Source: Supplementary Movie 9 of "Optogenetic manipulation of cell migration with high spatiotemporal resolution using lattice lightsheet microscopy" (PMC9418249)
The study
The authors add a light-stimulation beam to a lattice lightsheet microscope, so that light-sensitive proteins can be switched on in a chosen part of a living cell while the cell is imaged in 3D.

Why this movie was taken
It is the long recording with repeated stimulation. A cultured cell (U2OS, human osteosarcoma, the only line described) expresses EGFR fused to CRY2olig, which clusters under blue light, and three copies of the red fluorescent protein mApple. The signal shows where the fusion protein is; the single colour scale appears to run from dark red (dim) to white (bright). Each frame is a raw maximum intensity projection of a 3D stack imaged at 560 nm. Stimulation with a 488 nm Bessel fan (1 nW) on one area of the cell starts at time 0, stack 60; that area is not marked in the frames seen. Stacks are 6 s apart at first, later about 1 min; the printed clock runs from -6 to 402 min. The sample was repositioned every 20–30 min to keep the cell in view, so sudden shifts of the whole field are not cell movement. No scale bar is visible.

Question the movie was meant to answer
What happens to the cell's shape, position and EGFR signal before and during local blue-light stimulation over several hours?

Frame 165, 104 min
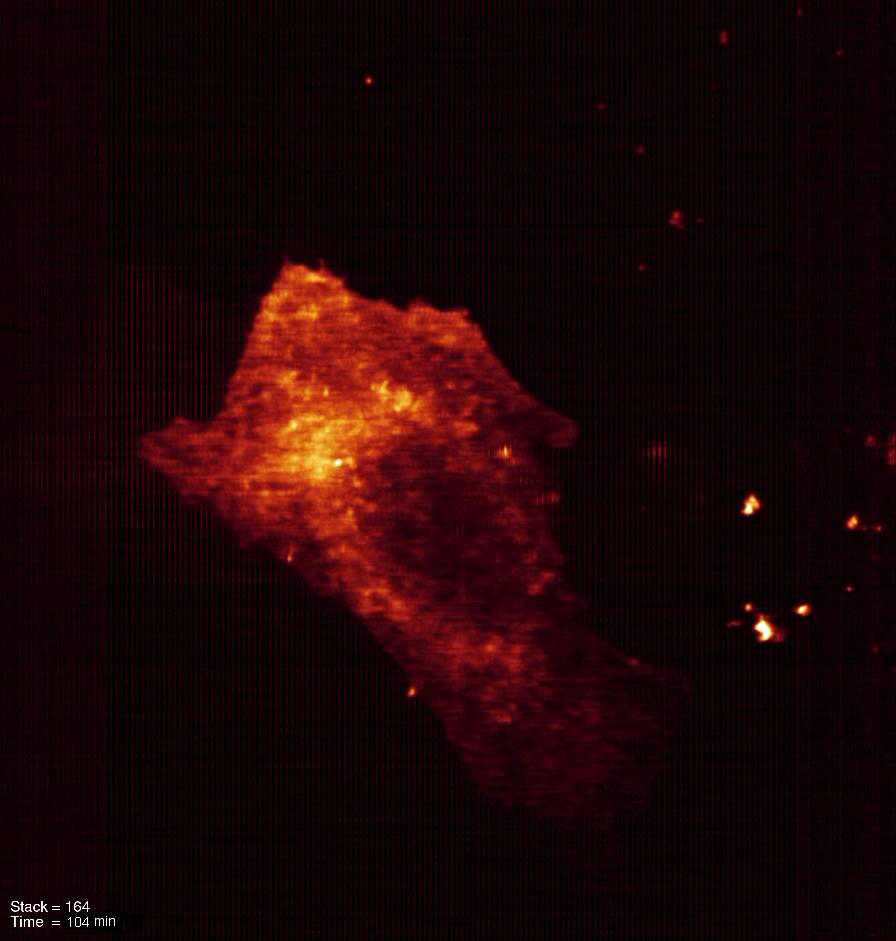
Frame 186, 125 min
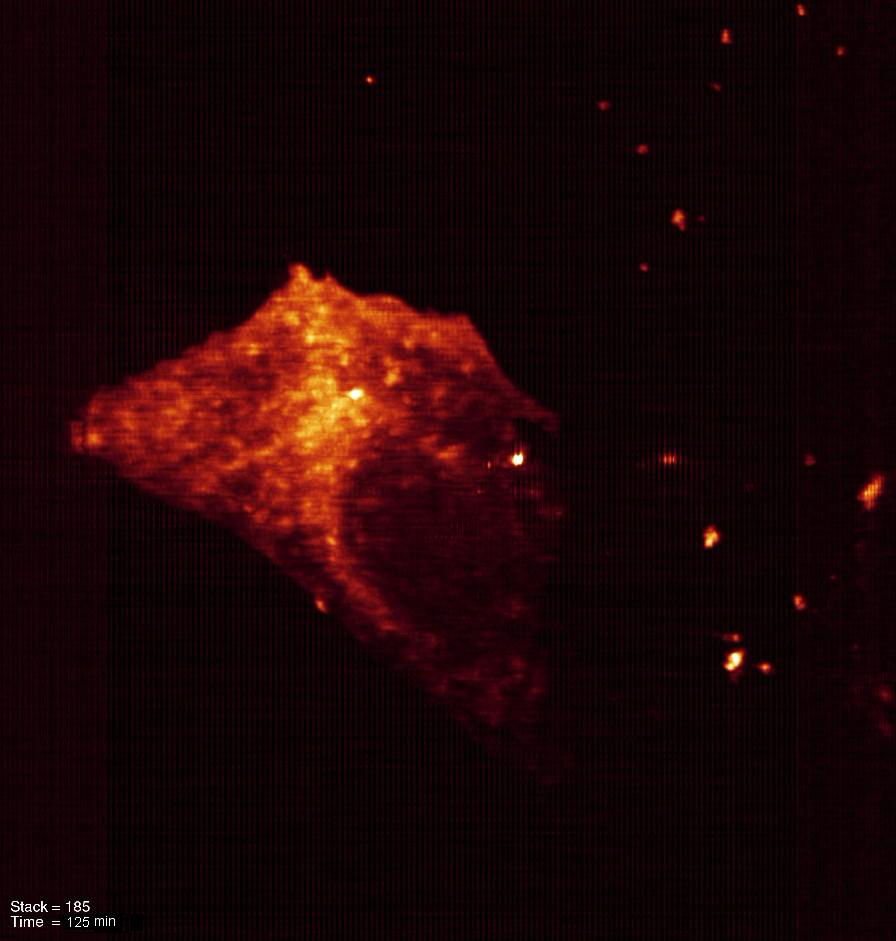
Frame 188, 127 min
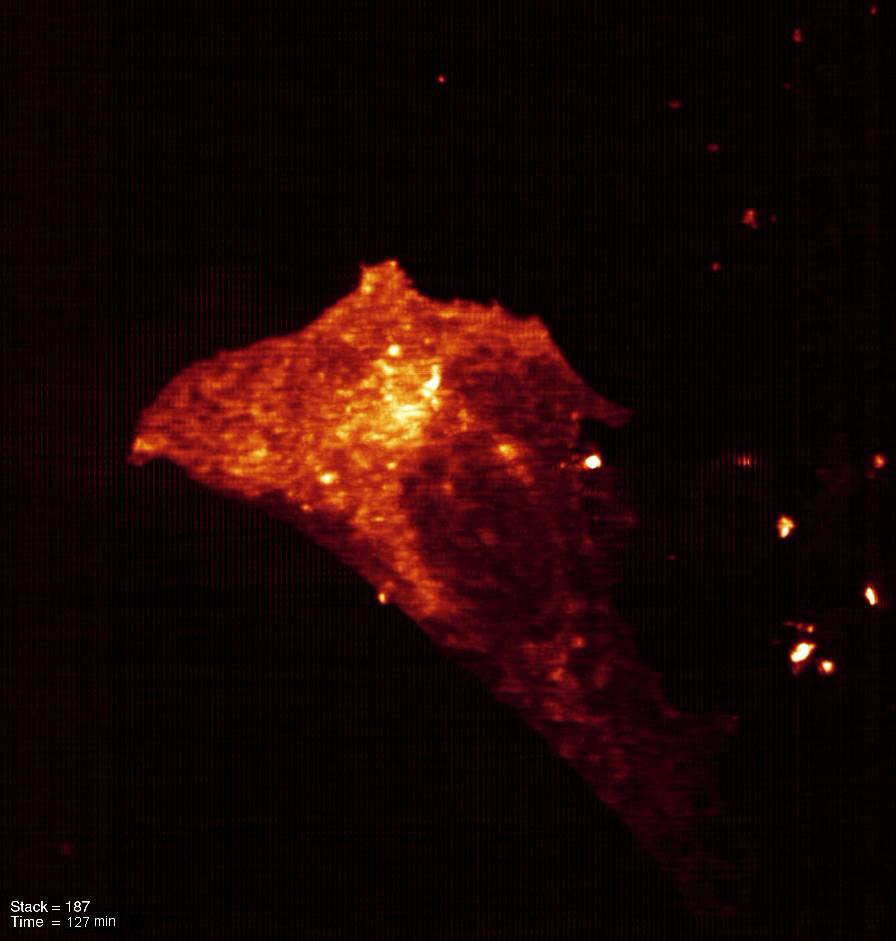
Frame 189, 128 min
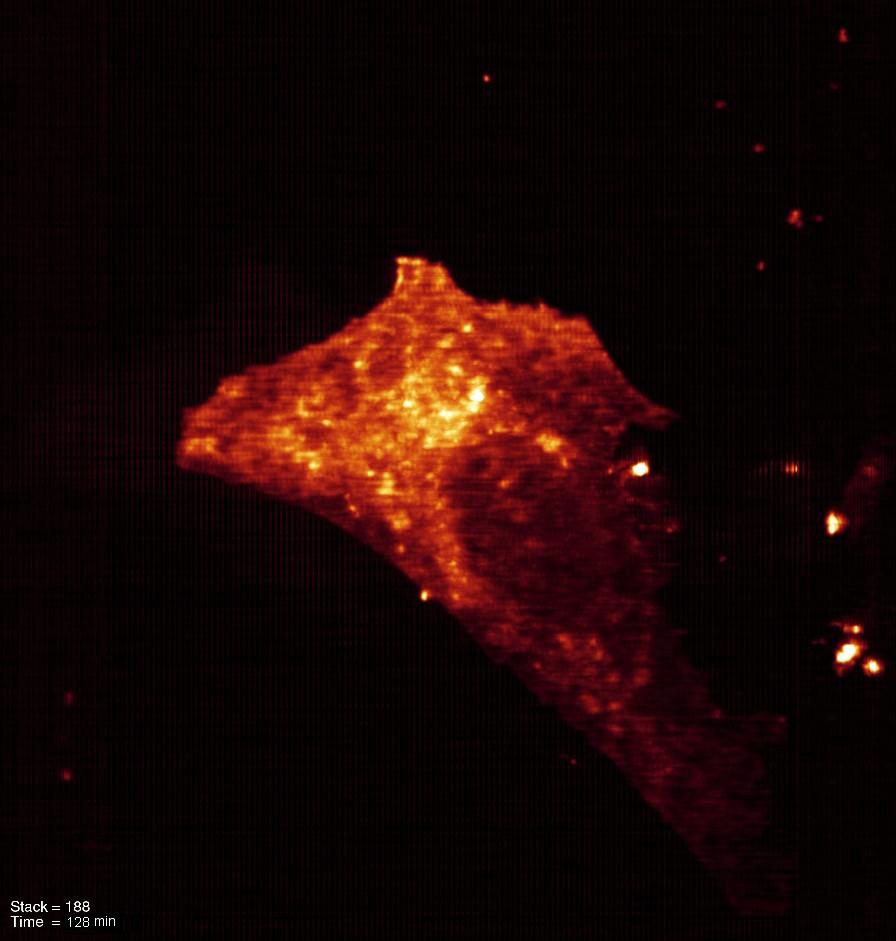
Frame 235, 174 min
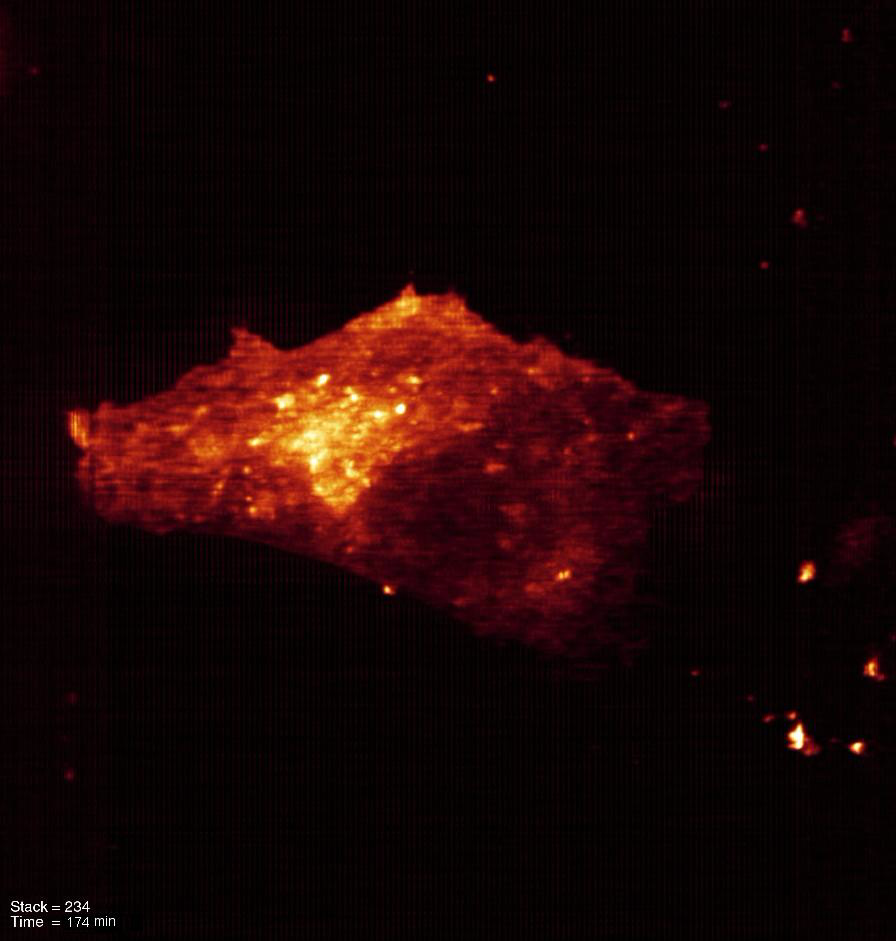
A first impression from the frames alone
The dimmer, unlit protrusion outcompetes the stimulated, receptor-rich front. Frames: from 86 min a side protrusion grows while the old front gains no lasting ground, and it leads by 174 min. At 104 min it carries about half the EGFR signal of the old front. Companion-movie beam positions put it outside the beam at the times shown. Inference: prolonged stimulation may desensitise or internalise receptor at the lit edge, signals may spread from endosomes, or intrinsic polarity and tension may override light. The stall of the lit edge is as notable as the unlit growth.

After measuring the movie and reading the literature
Lit cell edge pauses while beam stays put
In the one cell filmed, an arm grew about 11-16 µm away from the drawn light beam while the lit edge paused and slipped back; the beam was drawn in one place through that pause and the lit edge later led again, but the film cannot show whether the parked beam caused the pause.

What caused the stall cannot be tested here: one EGFR cell, no beam log, no unlit cell. The one test possible, front speed around each beam move, gave 1 clear case of 4, and that one is confounded.

Seen in 1 of 1 cell. The upper edge of the light-made lobe advances at 0.11-0.20 µm/min until about 50 min, then stops: 0.03-0.04 µm/min to 86 min and -0.05 from 86 to 200 min. The stall therefore begins before the window given by the first reader. The left flank turns outward at light-on, spreads at 0.22 µm/min, speeds up to 0.35 at 86-126 min, and becomes an arm 11-16 µm from the drawn beam row. Near 104 min it carries 0.34-0.52 of the front's signal in fixed patches, and the ratio rises later. From about 168 min its tip is cut by the edge of the imaged field. From 201 min the lit side advances again at 0.24-0.31 µm/min, and the cell goes that way for over two hours. 'Outcompetes' therefore describes an interlude.

The overlays add a variable the reader did not weigh. Movie 8 moves the beam at about 1, 31 and 51 min; Movie 10 then draws it at one stitched row from 51 to 243 min. A parked beam with limited reach would explain the pause, and PMC4029798 describes such a bounded lamellipodium under local Rac light.

Several measurements go against that. Front speed was the same before and after the 1 min move. The edge was already speeding up before the 31 min move. After the 51 min move it gained briefly and then nearly stopped. It slipped back under the parked beam where a fixed reach predicts holding. Leads in Movie 10 vary from about 2 to 10 µm. At 201 min the beam position is unknown until 228 min, Movie 10's stitch there disagrees with mine, and the text says the stimulated area was maintained. I put the parked beam at 0.4 as the main cause.

Signal spread beyond the beam and intrinsic branching remain open; the source itself says activated zones are 4-5 times wider than the beam. Lasting desensitisation fits poorly with the later advance, but a reversible form is untested.

Fig. 5 plots both arm and beam; the text mentions neither the arm nor the stall. No second EGFR cell exists in the movies opened. What remains is a caution: beam position must be tracked before lit and unlit fronts are compared.

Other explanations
1. Desensitisation or internalisation at the lit edge (about 0.15): for, the edge slips back under continued light. Against, the lit side advances again from 201 min under hours more stimulation, so it would have to be reversible. No surface or activity reporter: untested.
2. Spread of active receptor or signal from the lit zone (about 0.3, compatible with the best explanation): the source says activated zones are 4-5 times wider than the beam, with diffusion and side lobes contributing. With a 2 µm stripe, direct light at 11-16 µm is unlikely; signal spread is untested. Rows crossed by the lobe's left edge (299-343) lay near the beam at 334 until about 31 min.
3. Intrinsic polarity, tension or spontaneous branching (about 0.35): fits a mixed response to beam moves. No unstimulated EGFR cell gives a rate: untested.
4. Artefact: drift rejected up to 200 min. The arm's last part is cut by the field edge from about 168 min.
5. Side arm actually lit: overlays in Movies 8 and 10 and Fig. 5 say no; there is no beam log, and absolute beam position after 178 min is uncertain.
These overlap and do not sum to one. The reader's three readings are 1, 2 and 3; none is demonstrated, and 2 and 3 are not excluded.

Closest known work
Nearest: PMC9418249 (source, opened), the same cell; it plots arm and beam without comment. What is left as new is only the measured timing of stall, flank spread and drawn beam in that one cell.
PMC4029798 (opened, passages): PC-3 with PA-Rac1; a lamellipodium under local light reaches a maximum, then ruffles. Same: bounded extension. Differs: Rac, minutes, no migration.
PMC10553818 (opened, passages): HL-60 with opto-PI3K; local lateral light turns cells, and Rac adapts to steady PIP3 by local negative feedback. Same: response fades under unchanged input. Differs: neutrophil-like, minutes, many cells.
PMC10150694 (opened, passages): neutrophils with two competing fronts; receptor light biases the choice only late. Same: a lit front need not win. Differs: microchannels and GPCR.
PMC5482063 (opened, passages): optoPlexin light at the front causes local retraction and distal protrusions. Same: protrusion away from light. Differs: repulsive receptor.
PMC8595366, PMC6220176, PMC13279283: abstracts only.

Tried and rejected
Drift as the cause of stall or arm: rejected up to 200 min. 'Each beam move restarts the front': tested from checks and not supported (1 clear of 4, confounded). A fixed 5-9 µm reach: not supported, leads run about 2-10 µm in Movie 10. Debris matching at 262, 345 and 420 was weaker and differs from cell matching by up to about 30 px sideways, so absolute left positions after 200 min were not used. After about 243 min the mask joins debris; those left-tip values and the 240-272 min front speed were discarded. Movie 9 holds only the 560 nm channel, so the beam itself is not visible. The first tracking run returned nothing and was replaced by a check. Searches 21, 22, 25, 26, 29, 34 and 35 gave no earlier fixed-versus-moved beam test with EGFR; this is a limited search.

